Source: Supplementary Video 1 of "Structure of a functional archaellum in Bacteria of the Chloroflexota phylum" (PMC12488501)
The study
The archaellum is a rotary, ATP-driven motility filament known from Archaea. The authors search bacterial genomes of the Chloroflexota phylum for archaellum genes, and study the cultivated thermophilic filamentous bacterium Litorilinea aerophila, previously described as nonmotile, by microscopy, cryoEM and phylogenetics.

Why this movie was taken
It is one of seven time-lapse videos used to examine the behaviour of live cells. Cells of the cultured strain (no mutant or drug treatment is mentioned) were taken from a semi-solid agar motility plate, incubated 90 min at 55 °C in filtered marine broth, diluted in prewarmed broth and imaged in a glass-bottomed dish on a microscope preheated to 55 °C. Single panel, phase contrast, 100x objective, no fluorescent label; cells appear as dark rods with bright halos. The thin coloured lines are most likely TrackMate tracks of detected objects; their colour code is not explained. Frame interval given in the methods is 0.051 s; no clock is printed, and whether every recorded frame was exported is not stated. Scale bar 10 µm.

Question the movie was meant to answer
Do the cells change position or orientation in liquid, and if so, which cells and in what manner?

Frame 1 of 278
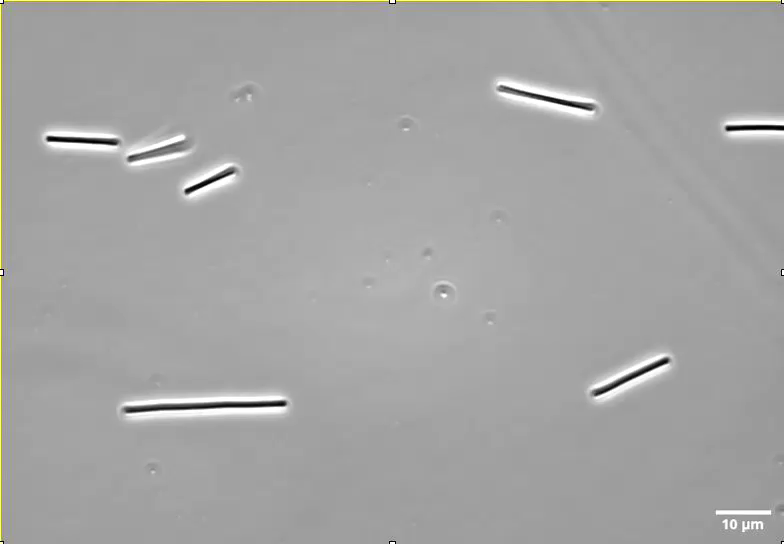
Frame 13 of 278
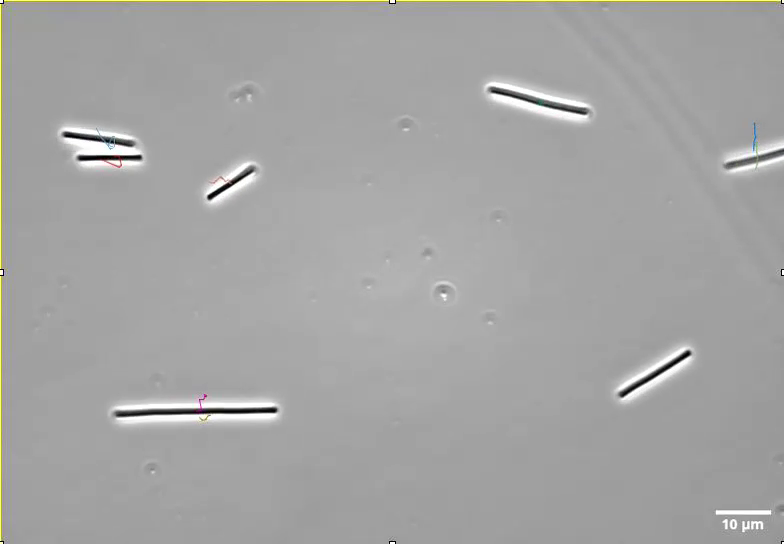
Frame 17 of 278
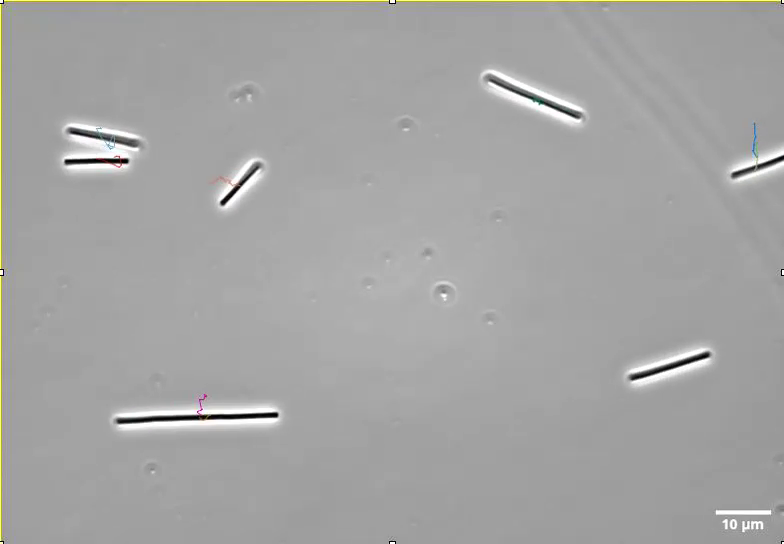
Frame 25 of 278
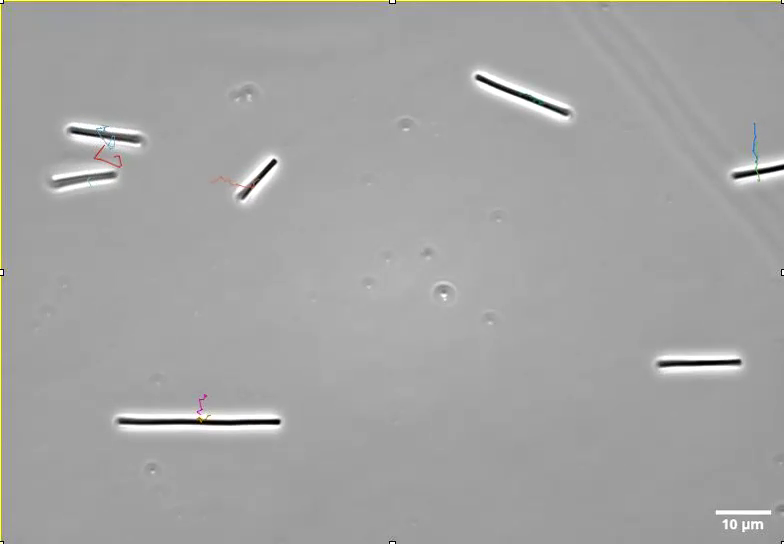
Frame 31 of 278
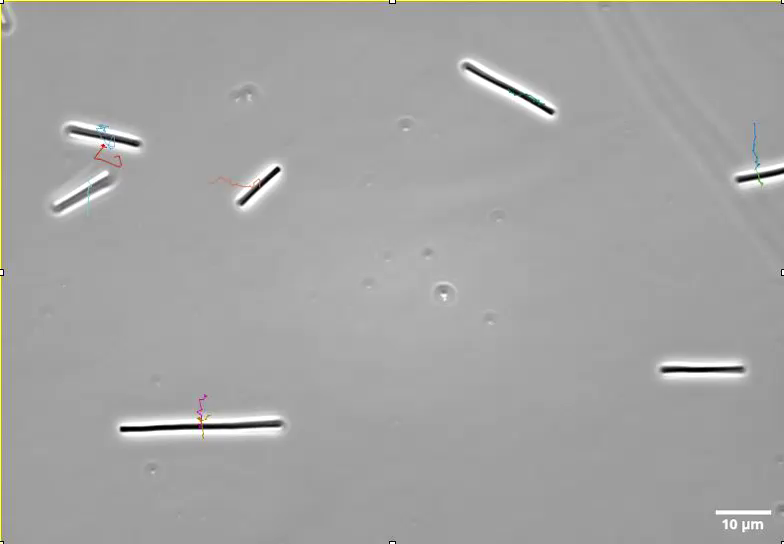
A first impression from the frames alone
Sharply focused swimmers share a net turning sense (clockwise in the image), suggesting wall-induced circling from one common motor handedness. Seen, estimated by eye: the 18 µm rod turns about 220° clockwise over the movie. The shortest rod turns about 270° clockwise from frame 39 on, with small swings back. The 15 µm rod turns about 45-50° clockwise before leaving. The short rod turns clockwise on meeting the filament (214-234), back while its tail is on the filament, then clockwise again once free (256-278). The 19 µm rod turns clockwise while in focus (183-223), then partly back as its nose defocuses. The slow former partner and the strongly defocused rods show no consistent sense. Known: bacteria driven by a helical filament circle near a solid surface, with a sense set by the direction of rotation. Inference: active rods near the glass may share one predominant rotation sense. The notes dismissed shared circling because the former partner turned the other way, but that rod is nearly passive. Against this, four or five rods are few, and shear could turn rods toward the downstream direction. The shortest rod turning well past that direction argues against simple alignment.

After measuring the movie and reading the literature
Some swimming rods curve clockwise; no shared rule
Three swimming rod-shaped bacteria clearly curve clockwise in this movie, but a fast rod beside them turns the other way and the companion movies do not show a significant shared direction, so a common turning sense is not established.

Three swimming rods in this movie clearly curve clockwise, but a fourth turns counter-clockwise, and a shared sense is not established. The tests that would decide the cause, turning near the upper glass and without flow, cannot be run on these files.

I tracked each rod's long axis. The 18 µm rod turns 209° clockwise. The shortest rod swings about 60° counter-clockwise, then about 286° clockwise. The 15 µm rod turns 46° before leaving. All three keep the same end in front throughout, so these are swum curves. Thermal rotation is rejected for the 18 µm rod on a theoretical estimate (13 SD; 3.3 SD against its own noise). It reaches downstream by the long way, which argues against simple alignment.

The counterexample lies beside them. The right-hand partner of the first pair swims at about 8 µm/s and turns 85° counter-clockwise in frames 7-57, before and after its nose defocuses. It starts in contact with another rod, as the crosser does before its 68° clockwise turn, so contact may steer both. The 19 µm rod ends near where it began. In focus, six of seven moving cells lean clockwise (p=0.20), but two of the six mostly drift.

The other movies do not show the rule. In MOESM7 a 12 µm rod, in focus and swimming, turns 57° counter-clockwise. Two further counter-clockwise rods are weak cases, slow or at the frame edge. In MOESM8 a 6.5 µm rod turns 451° clockwise over tracked pieces, mostly spinning with little travel. MOESM6 and MOESM8 are overlapping crops of one recording. Elsewhere three of six in-focus cells lean clockwise, two of the rest being near zero; over all movies nine of thirteen do, p=0.12. Slow windows lean clockwise as well.

What is seen is individual turning of either sense with an insignificant clockwise lean. Why the rods turn is untested: unsteady propulsion, tilt, contact and drift are inferred, and wall circling by a one-way motor remains open. The lean in focus and the long clockwise runs count for it. Focal height, flow and mirroring are unrecorded.

Circling near walls is known for E. coli, while two archaeal isolates showed essentially no extra curvature near glass. In the passages, Fig. 4 and supplement searched, the source paper reports swimming, switching and body rotation but no turning sense. Video 7 was not opened.

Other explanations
1) Wall-induced circling with a predominant motor sense, blurred by switching and tilt (about 25%). For: the 18 µm rod turns cw from heading 192° to 398°, same end leading; the 6.5 µm rod of MOESM8 sums +451° over tracked pieces; defocused moving windows average -0.4°/s against +7.7°/s in focus. Against: in-focus ccw swimmers; no significance; slow windows also average +3.5°/s; the 6.5 µm rod mostly spins with little axial travel.
2) Alignment to flow or shear as main cause (about 10%). For: most rods drift to lower right; the fast ccw rod ends pointing down to down-right. Against: the 18 µm rod reaches downstream by the long way; the shortest rod passes it by about 150° (downstream taken as about 50°); heading explains 13% of variance in the main movie.
3) Contact steering (part of the best explanation): crosser and ccw partner both turn during or just after contact; it cannot account for the 18 µm and 15 µm rods, which touch nothing in the frames viewed.
4) Thermal rotation: rejected for the 18 µm rod on the theoretical estimate, adequate for the slow partner.
5) Tracking, stage or splicing artefact (under 5%): debris fixed, angles continuous.

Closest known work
Nearest: PMC4438609 (opened): E. coli swims cw circles near a solid wall and ccw near a liquid-air surface through counter-rotation of body and flagella. Same proposed mechanism; differs in organism and in having a consistent sense. What would be new is a shared sense in an archaellum-driven bacterium, which is not established here.
PMC12423643 (opened): Haloarcula- and Haloferax-like archaea show essentially no change of track curvature near a wall, unlike bacteria. Same kind of motor, different cell shape; argues against assuming wall circling.
PMC4307647 (opened): Halobacterium has right-handed filaments, cw rotation forward, ccw backward; 72% of tethered Sulfolobus rotate ccw, 18% cw, 10% switch. Handedness and switching, not circling.
PMC13319060 (opened): L. aerophila envelope; no trajectory analysis in passages found.
PMC6534597 (search listing only): Halobacterium motor torque.

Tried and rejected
- Counting MOESM6 and MOESM8 as independent: offset 682 px, overlap correlation 0.85-0.90 at frames 1, 100 and 200 (0.59 at frame 326) against 0.14 for mismatched frames.
- Large net angles from merged rods (MOESM6 tracks 19 and 22, main track 16 before frame 256): not used.
- A constant turning term after fitting heading: main 9.1°/s, cell-bootstrap CI -5.3 to 14.9; others 5.3, CI -6.6 to 11.2. Neither differs from zero, but both are cw in sign, against my reading.
- Swimming versus slow windows: slow windows average +3.5°/s, so the lean is not tied to propulsion.
- Focus as height: end darkness only, uncalibrated, contrast differs between movies; the >85 cut-off was chosen once and not varied.
- Not possible here: flow-free chamber, upper glass, mirroring, MOESM9.

